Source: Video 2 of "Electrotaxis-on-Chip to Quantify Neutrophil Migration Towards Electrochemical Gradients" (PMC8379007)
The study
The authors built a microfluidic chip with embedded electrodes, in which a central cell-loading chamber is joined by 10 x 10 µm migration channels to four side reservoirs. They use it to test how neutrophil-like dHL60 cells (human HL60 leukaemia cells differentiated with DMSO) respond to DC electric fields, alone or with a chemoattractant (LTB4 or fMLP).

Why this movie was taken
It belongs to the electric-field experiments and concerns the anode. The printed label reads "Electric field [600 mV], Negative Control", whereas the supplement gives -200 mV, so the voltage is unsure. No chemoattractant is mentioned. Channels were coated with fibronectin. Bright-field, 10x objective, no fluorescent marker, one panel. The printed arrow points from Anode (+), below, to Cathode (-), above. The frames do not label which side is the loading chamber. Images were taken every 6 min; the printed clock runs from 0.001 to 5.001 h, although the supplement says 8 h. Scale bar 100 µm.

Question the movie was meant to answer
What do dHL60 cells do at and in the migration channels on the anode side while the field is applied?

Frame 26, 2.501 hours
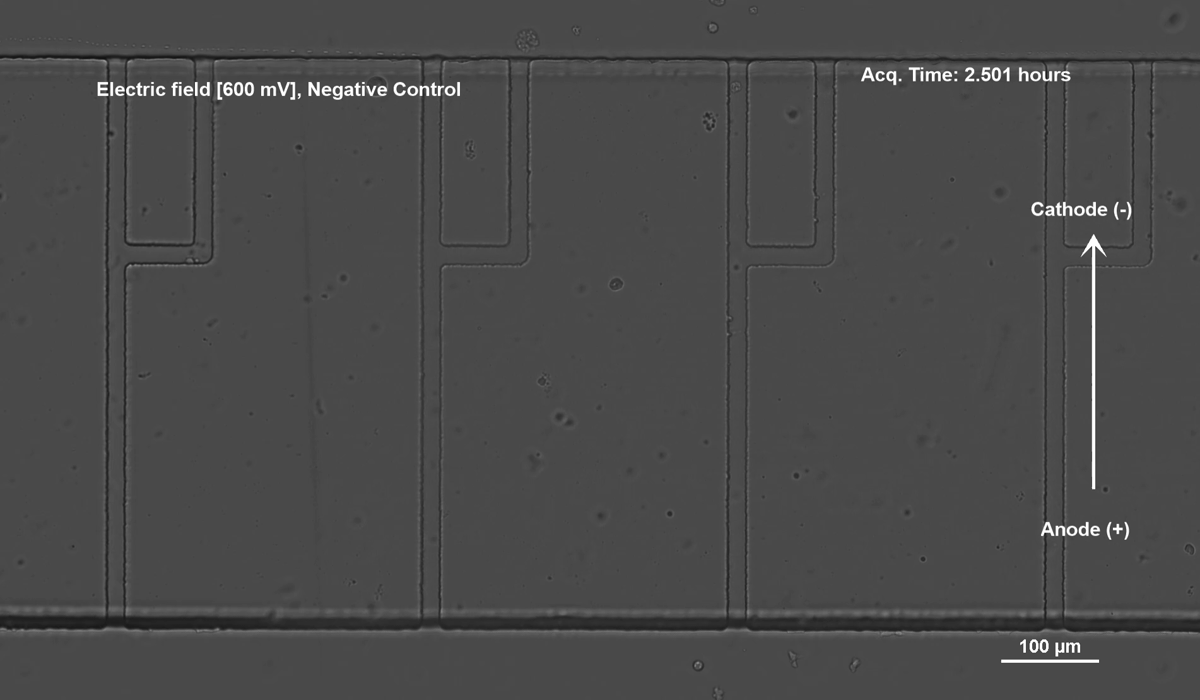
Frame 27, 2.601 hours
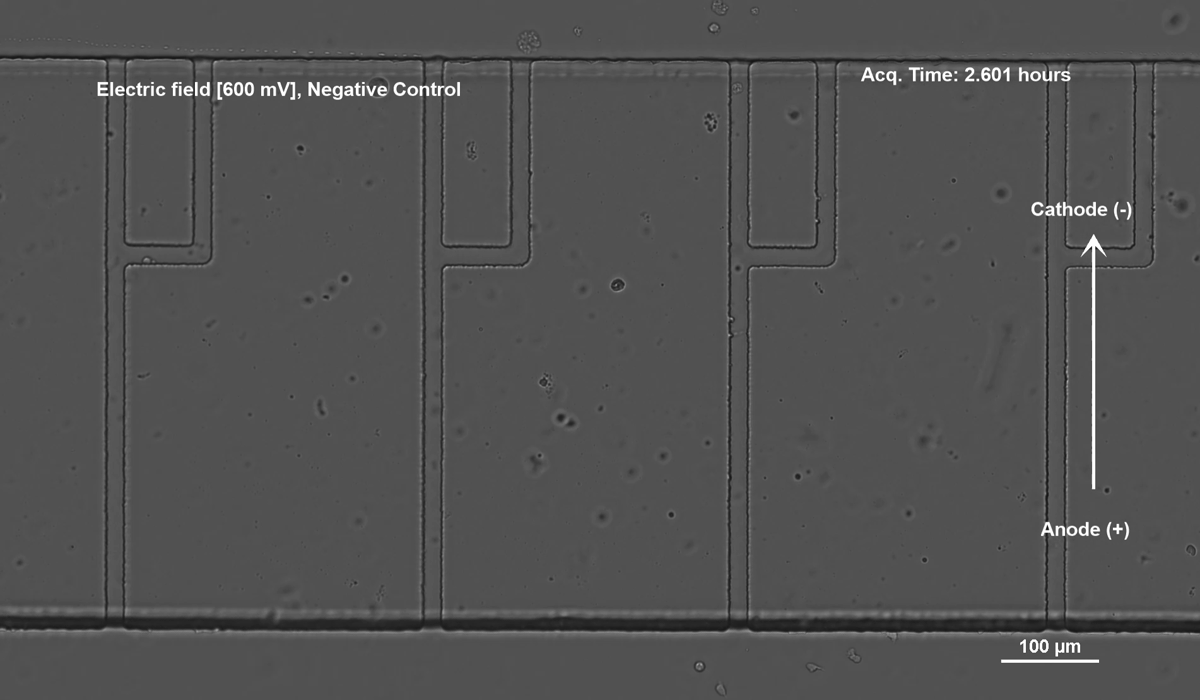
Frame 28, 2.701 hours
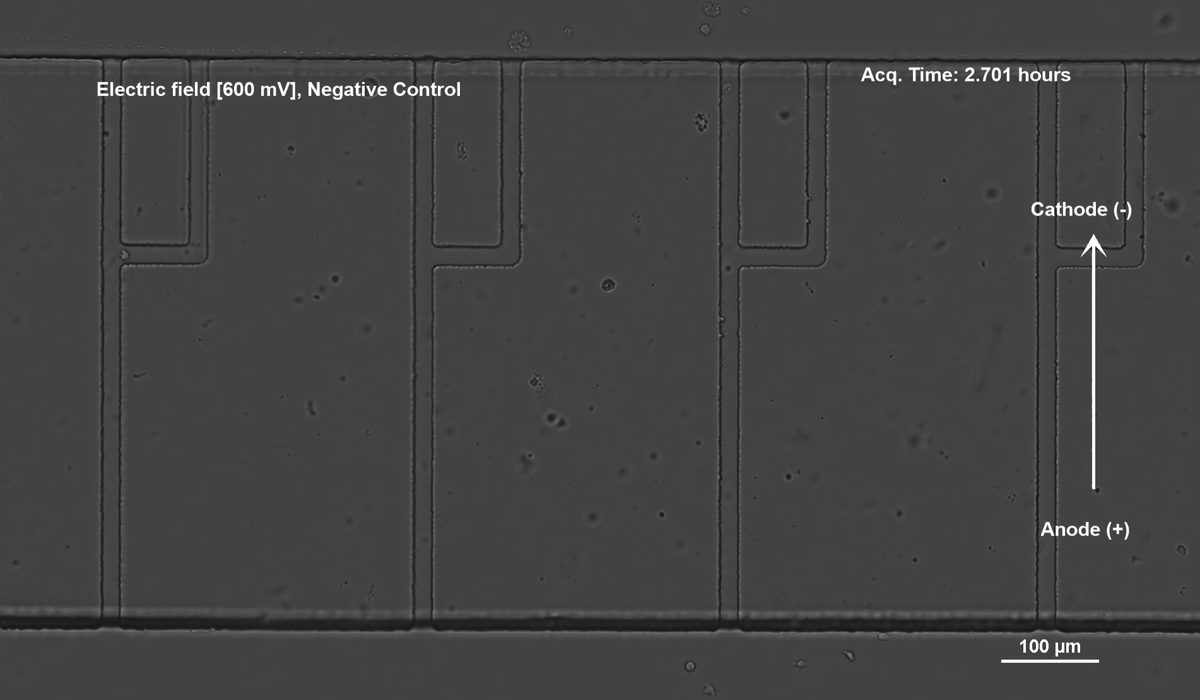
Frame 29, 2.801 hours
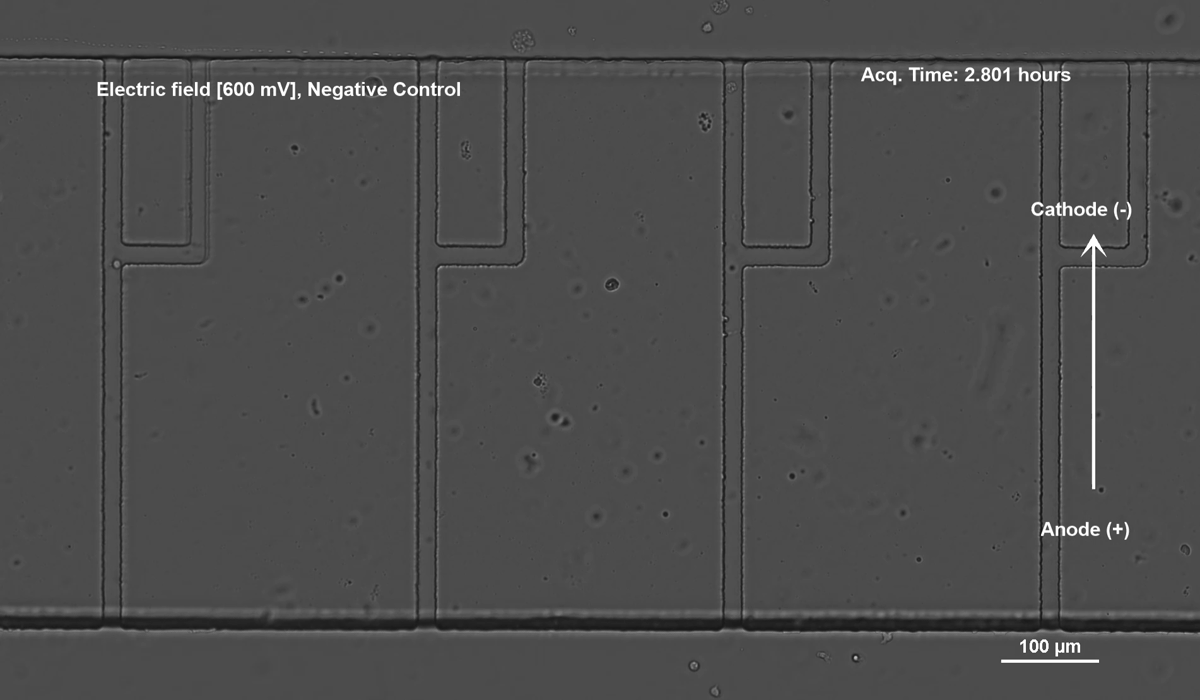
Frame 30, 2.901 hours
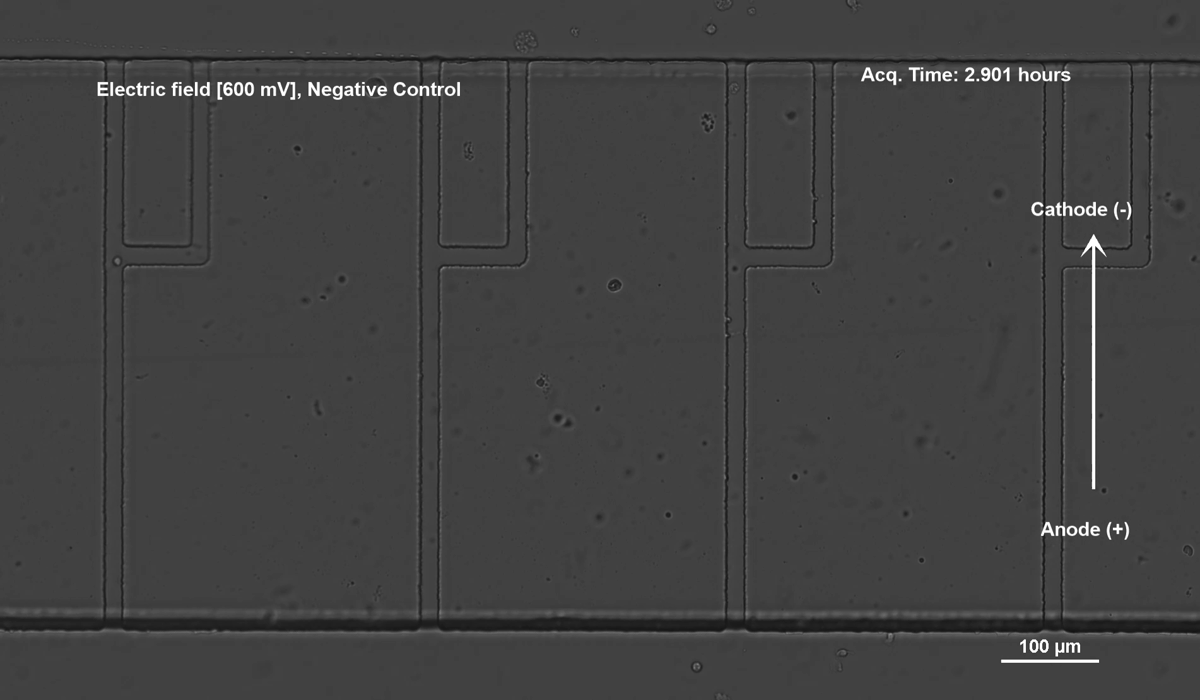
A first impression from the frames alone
Cross-arm runs that look 'across the field' are probably along the local field, so the shuttling cell may have made several aborted cathodeward runs. Seen: after reaching the junction, the cell goes back along the cross-arm to the bend, returns, repeats this, tries the cathode-side straight arm, returns, then goes anodeward. My earlier notes treated cross-arm runs as neutral because they are perpendicular to the printed arrow. In an insulating device, current follows the fluid path, so local field lines should turn with the channel. The side branch and straight arm both open to the cathode chamber and should share the current, so junction-to-bend is locally cathodeward. The branch is the longer path, so its field should be weaker. On that reading the cell made at least three locally cathodeward excursions, each cancelled, before its anodeward run. This changes how its choices should be scored and makes the forked design an unintended field-strength choice. One cell cannot show a bias.

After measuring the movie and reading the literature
Side-branch runs follow the modelled field direction
One neutrophil-like cell wandered back and forth around a channel fork for six hours; the paper's own field model shows that the sideways arm lies along the field, but this one cell cannot show whether it was responding to the field or just wandering.

What cannot be tested comes first. There is no field-off or reversed-polarity movie, no measured field, and one cell. Arm choice and the cause of the reversals are therefore untested.

What is seen: one cell enters the first channel's side branch from the loading chamber and stays around the fork to the end of the movie. It pauses at the junction (frames 29-32), runs along the cross-arm to the bend, returns, repeats this, tries the straight arm, returns, and enters the stem towards the anode. In channel-following coordinates the three cathodeward excursions are 89, 74 and 64 µm, and 3 of 3 are cancelled.

The field-geometry argument holds as a model. Current in an insulating network follows the channels, and Fig. 2D(ii) of the paper already plots the potential on these forked channels, with the gradient passing through cross-arm and branch. The movie's dimensions give a branch field of 0.69 and a stem field of 1.69, relative to the straight arm. The upper edge is the loading chamber near 0 V, not the cathode chamber.

'Aborted cathodeward runs' goes beyond the data. The first reader's window closes before the stem run is itself cancelled at -115 µm and followed by the longest cathodeward run, 200 µm, and then another anodeward one. From frame 29 to 81 the cell makes 15 cathodeward and 19 anodeward steps (p=0.61), and 5 of 7 arm entries are cathodeward where about 4.7 would be expected. An unbiased walk on the three-arm network gives as many long reversals in 28-35% of simulations.

Some measurements oppose undirected wandering. Over frames 20-81 cathodeward steps were faster, 6.5 v 4.8 µm/min (p=0.043), though this depends on the threshold. Power is poor: a 60% bias would be detected 14% of the time. The cell's speed also resembles field-exposed more than field-free cells in Fig. 6, so the field may have raised its motility. A weak directional response is not excluded.

The other three movies have the same fork on the loading side. At one Video 1 fork cells linger and shift, but cannot be linked.

Neutrophil exploration of 10 µm mazes (PMC5789854) is the nearest behaviour found; HL60 reversals and branch choice under unequal resistance are also known. No field-strength arm choice was found.

Conclusion: score cross-arm movement along the channel. This is a useful correction whose field half the authors already plotted. For this one cell it shows neither electrotaxis nor its failure.

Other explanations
(a) Genuine field-steered cathodal runs, cancelled by something: about 15%. For: modelled direction, faster cathodeward steps (p=0.043, threshold-dependent). Against: anodeward runs of 179 and 157 µm also occur, no excess of cathodeward steps.
(b) Field raises motility without steering this cell: compatible with (2). For: its 5-6.5 µm/min resembles the 600 mV cathode cells (about 6) and not the 0 mV media cells (below 1) in Fig. 6, if the figure's velocity is comparable. Untested.
(c) Negligible real field in the channels: perhaps 30%, also compatible with (2). For: steel electrodes at 600 mV, said to be below electrolysis, may lose much voltage at their surfaces (established knowledge, inferred here). Against: cathode counts and velocity rise with voltage.
(d) Passive flow or electro-osmosis: about 5%. Against: reversals, wall-hugging pauses, elongated shapes.
(e) Residual chemical, pressure or cell-trail cues: about 12%, untested.
(f) Cell identity swap: about 3%; one mobile cell seen at this fork.

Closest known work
Nearest opened: PMC8379007 (source) for the field at the forks; it models the potential but does not score tracks by it. For behaviour, PMC5789854 (opened, passages): human neutrophils wandering in 10 x 10 µm mazes under C5a or IL-8. Same: exploration of side channels. Differs: primary cells, chemokines, no field.
PMC7220926 (opened, passages): branch choice at asymmetric bifurcations with a resistance circuit; chemotaxis, no field.
PMC8595366 (opened, passages): HL60 reversals in straight channels, more in slow, weakly polarised cells; optogenetic stimulation, no field.
PMC11806051 (opened, passages): DC field plus 3-11 µm channels, breast cancer cells; passages read describe a channel array without forks.
PMC10150694 and PMC3608730: search abstracts only, not opened.
Left as new: only the rescoring of one cell by channel-following direction. No paper on leukocyte arm choice by field strength was found in six searches (two of checks were electrotaxis-specific device searches); a limited search.

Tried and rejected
Automatic tracking was captured by the burned-in label and a path tracker failed at several frames, e.g. 40. A first null on a single line (12-30%) was replaced by one on the three-arm network (28-35%). Scoring the Video 1 fork was abandoned for lack of secure identities. Voltages were not extracted from the low-resolution map. The earlier reading 'no detectable response' was narrowed because power is low and the speed test partly opposes it.

